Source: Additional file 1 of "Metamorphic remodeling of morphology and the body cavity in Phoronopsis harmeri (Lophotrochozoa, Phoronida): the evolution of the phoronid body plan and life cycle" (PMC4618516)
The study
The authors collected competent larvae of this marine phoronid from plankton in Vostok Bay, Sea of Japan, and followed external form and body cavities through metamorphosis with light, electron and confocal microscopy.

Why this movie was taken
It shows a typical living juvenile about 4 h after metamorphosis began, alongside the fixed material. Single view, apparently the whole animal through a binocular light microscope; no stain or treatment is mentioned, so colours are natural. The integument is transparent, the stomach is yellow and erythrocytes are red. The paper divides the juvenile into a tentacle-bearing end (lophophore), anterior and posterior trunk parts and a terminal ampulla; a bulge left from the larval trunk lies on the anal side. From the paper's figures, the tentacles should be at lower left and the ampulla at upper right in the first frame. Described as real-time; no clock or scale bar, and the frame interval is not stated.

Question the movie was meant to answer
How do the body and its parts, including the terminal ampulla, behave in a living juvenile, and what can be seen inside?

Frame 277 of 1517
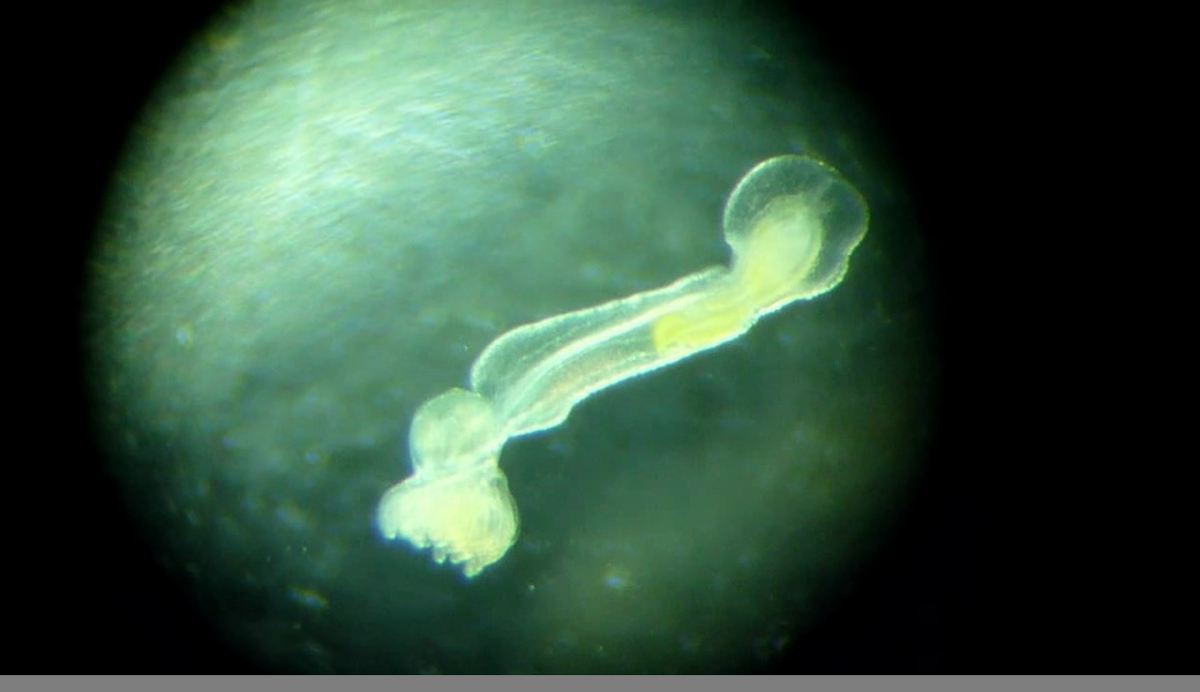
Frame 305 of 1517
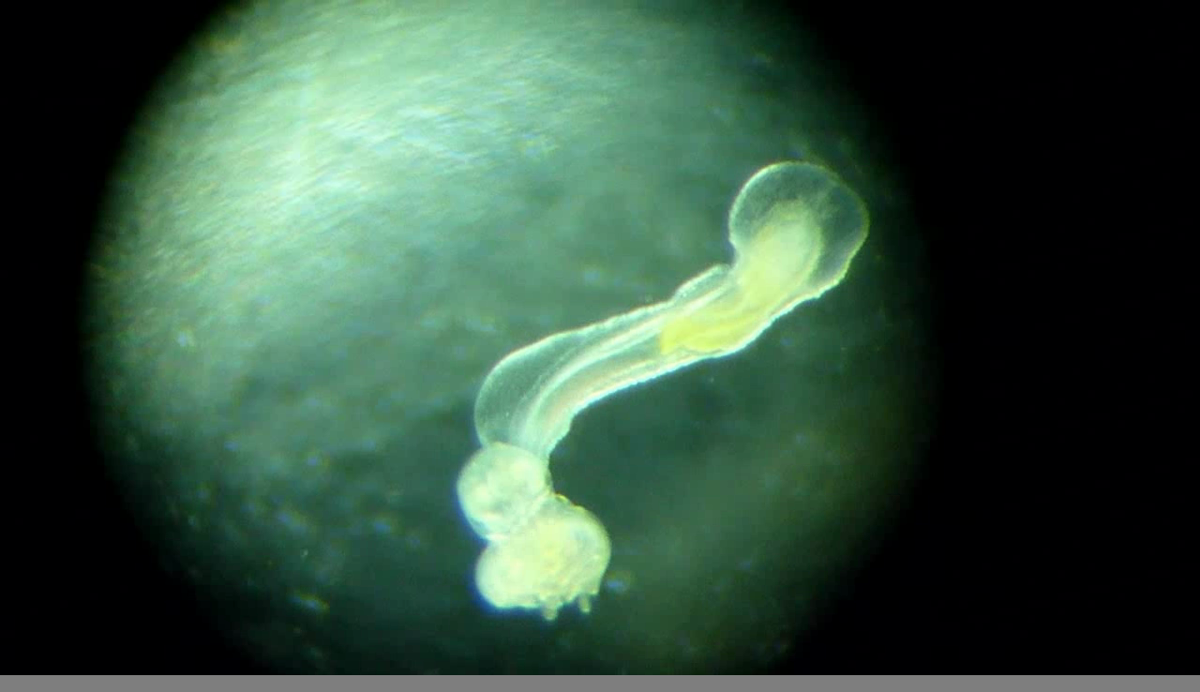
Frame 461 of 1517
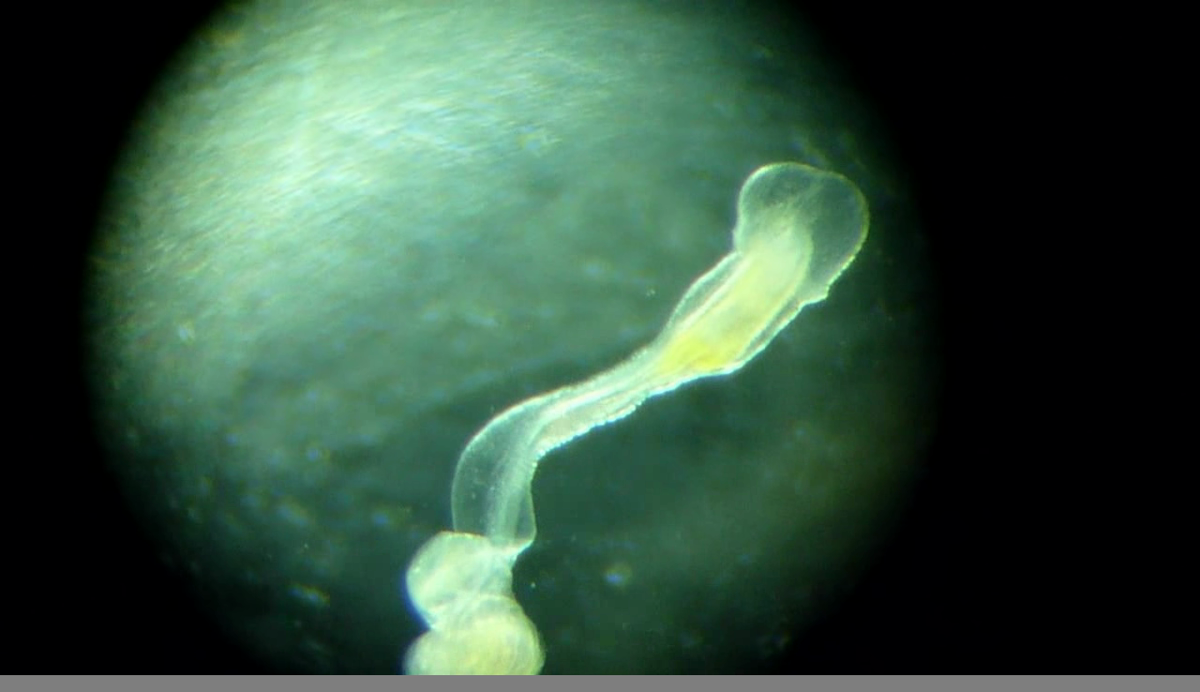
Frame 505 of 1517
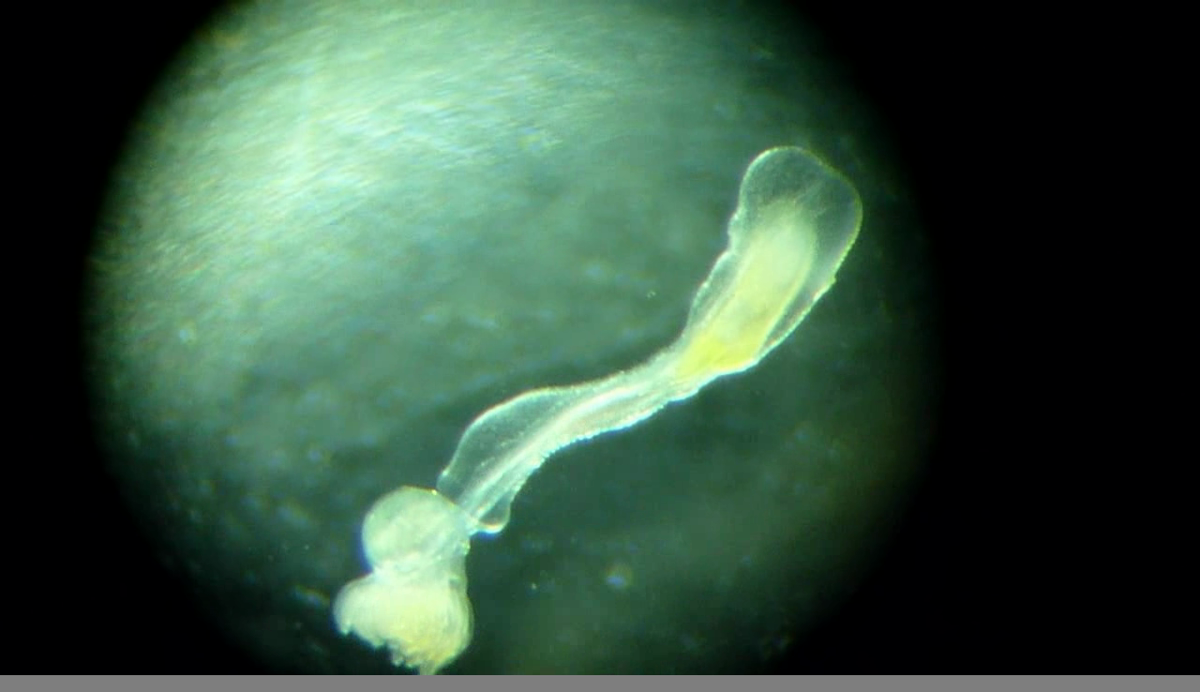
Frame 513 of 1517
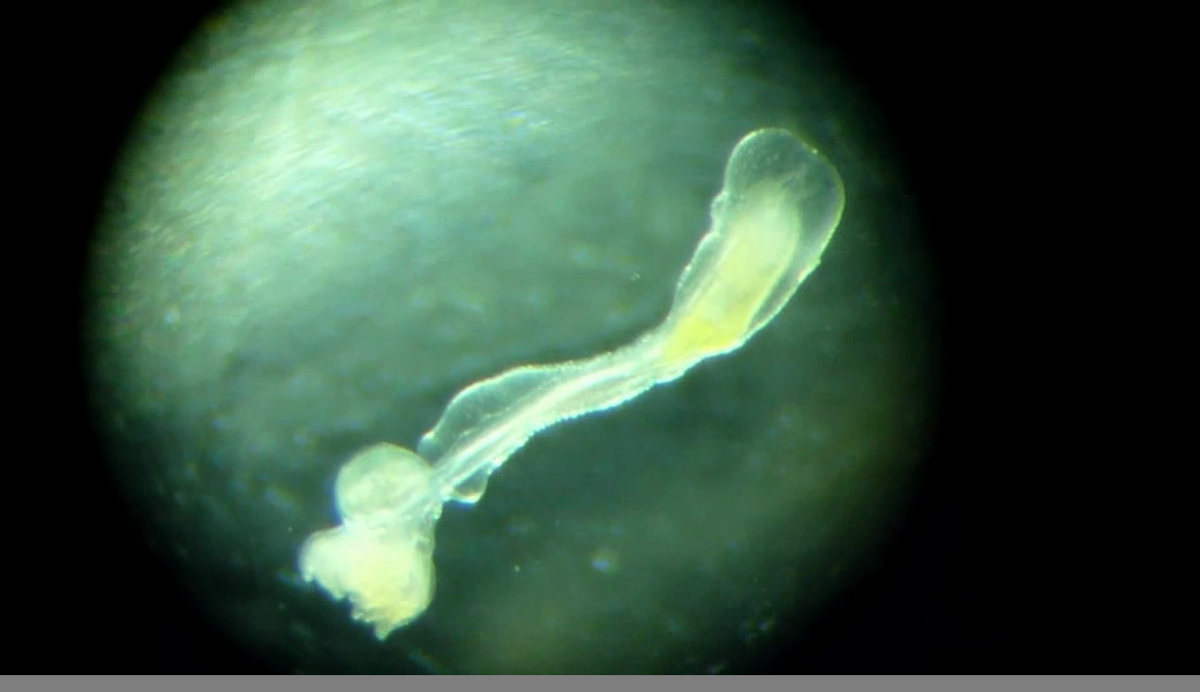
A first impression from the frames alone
The front end runs the same bend, extend and swing-back sequence twice with closely matched timing, while the ampulla does something different each time. Seen: the lophophore curls away from the anal side, moves out on a thinning trunk with the crown turned back, then swings toward the anal side as a pouch and knob appear behind it. Matching postures are about 710 frames apart: 347 with 1057, 461 with 1169, and 505 with 1213. A weaker bend near 1430-1449 reverses before becoming a full curl. In the first sequence the ampulla stays broad with the gut inside it; in the second it hooks, then swells to a dome. Inference: the anterior trunk may have a stereotyped motor sequence, perhaps searching or early burrowing, that runs independently of the posterior end only hours after the body was rebuilt. Two repeats cannot establish a rhythm. The notes describe each movement but do not link them as one repeated program.

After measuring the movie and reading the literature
Newborn phoronid's front end repeats one sweep
In one four-hour-old phoronid juvenile, two of three bends of the front end were followed by the same stretch and swing-back with closely matched timing, while the tail ampulla showed no matching repeat.

One juvenile was filmed, and its front end bent toward the oral side three times. Two of the three bends became the full sequence of curl, extension and swing-back; the third, from frame 1387, reached 39 degrees and went back the way it came. Onsets were 705 and then 417 frames apart, so there is no rhythm.

The first reader's claim holds for part of the sequence only. Over the whole window from bend to return, the two crown paths match loosely, and 21-22% of random smooth paths do as well. The curl is entered differently: the second is tighter and the crown covers the larval lobe. From full curl onward the match is close. Extension and swing-back repeat at a lag of 723 frames with a residual of 0.060, which at most 1 of 400 surrogate paths of any kind equalled. Thirteen angle and length crossings lag by 702-735 frames, and the match is continuous, not confined to the sampled postures. Time-reversed and shuffled orders match less well. In both swing-backs the neck skin folds into an oral pouch and a small anal bleb. The dish shift at 508-535 does not explain this, because all measures are taken from the stomach.

The posterior end shows no matching order (0.61 forward, 0.61 reversed, 0.60 shuffled), and similarity of anterior posture does not predict similarity behind. This supports a different ampulla shape each time. It does not show independence: the null is broad, and Fig. 4 shows one trunk cavity reaching from neck to ampulla.

The likeliest account is a spontaneous movement of fixed order after a full bend, made by the trunk muscles seen by 40 minutes on a fluid skeleton. Cause is untested. Because the repeat is strong only after the curl, simple mechanical recovery of a bent trunk is a serious rival, and two runs in one animal cannot separate it from a nervous sequence. Searching and burrowing are untested, since there is no sediment.

The paper describes a flexible digging ampulla and blood pumped by body movement, but no such sequence; the figures of 4-h juveniles (9b, 10) are still images. The nearest paper opened, PMC4026883, mentions contractions of the ampulla and anterior body at the start of metamorphosis. The other movie shows only the posterior end. Ordered slow body movements are common in soft animals (established knowledge), so this is a new case of a known kind. Long films of several juveniles, with and without sand, are needed.

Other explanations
1. Body mechanics alone, no central sequence (about 28%): a lopsided fluid-filled trunk that has bent fully has one easy way back. For: the repeat is strong only after the curl (residual 0.060 for 325-646 against 0.194 for 240-560), smooth slow changes, same neck folds. Against: matched duration (255/276 frames) is not demanded by mechanics, though nothing here excludes it. Not separable from the best explanation with these data.
2. Coincidence of slow irregular movement (about 14%). For: only two full runs; full-window match reached by 21-22% of surrogates. Against: extension and return match at 0-0.3% of surrogates, with the largest-movement window chosen by the same rule in each surrogate.
3. Evoked by operator, light, water or contact (about 3%). For: dish moved at 508-535. Against: this follows the first bend and extension, and no comparable jump precedes 970.
4. Looped or spliced film: rejected; ampulla shape differs in the two passes.
Function (searching, burrowing, moving blood) is untested; no sediment is present. The stomach front reddens by eye at about 343-388 and 1000-1024, unmeasured.

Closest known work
Nearest opened: PMC4026883 (opened by keyword), whose Movie 1 legend reports 'strong contractions of the ampulla and anterior portion of the body' at the start of metamorphosis in the same species. Same: anterior movement in newly metamorphosing P. harmeri. Differs: earlier stage; no order, repeat or timing in the passages read; I did not see that movie. PMC4618516 (source, opened): same film, ampulla flexing and digging, no anterior sequence. PMC3658900 (opened by keyword): juvenile muscles and tentacle flicks; no trunk sequence in the passages read. PMC3882753 (abstract only): spontaneous nerve-dependent body contractions in Hydra, a similar kind of behaviour in another phylum. PMC9923007 (abstract only): burrowing mechanics. Left as new: the measured order and timing of one extension and swing-back, twice in one juvenile. Older phoronid behaviour papers outside the open collection were not searchable.

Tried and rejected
Dish drift by phase correlation failed (jumps of +/-70 px); replaced by stomach-centred measures and a tracked debris speck, which is lost when the crown passes. Silhouettes failed in several windows, so ampulla area and width support no claim. Gut-tip tracking in Additional file 2 jumped. Lengths step near 970-1000 where crown and larval lobe merge. The block shuffle was too lenient, so smooth surrogates were added; they upheld extension and swing-back but not the whole sequence. A possible earlier cycle ending at frame 1 (matches 1312 at r=0.80) is not counted, as its bend is not filmed. Frame rate is not stated, so no seconds are given.

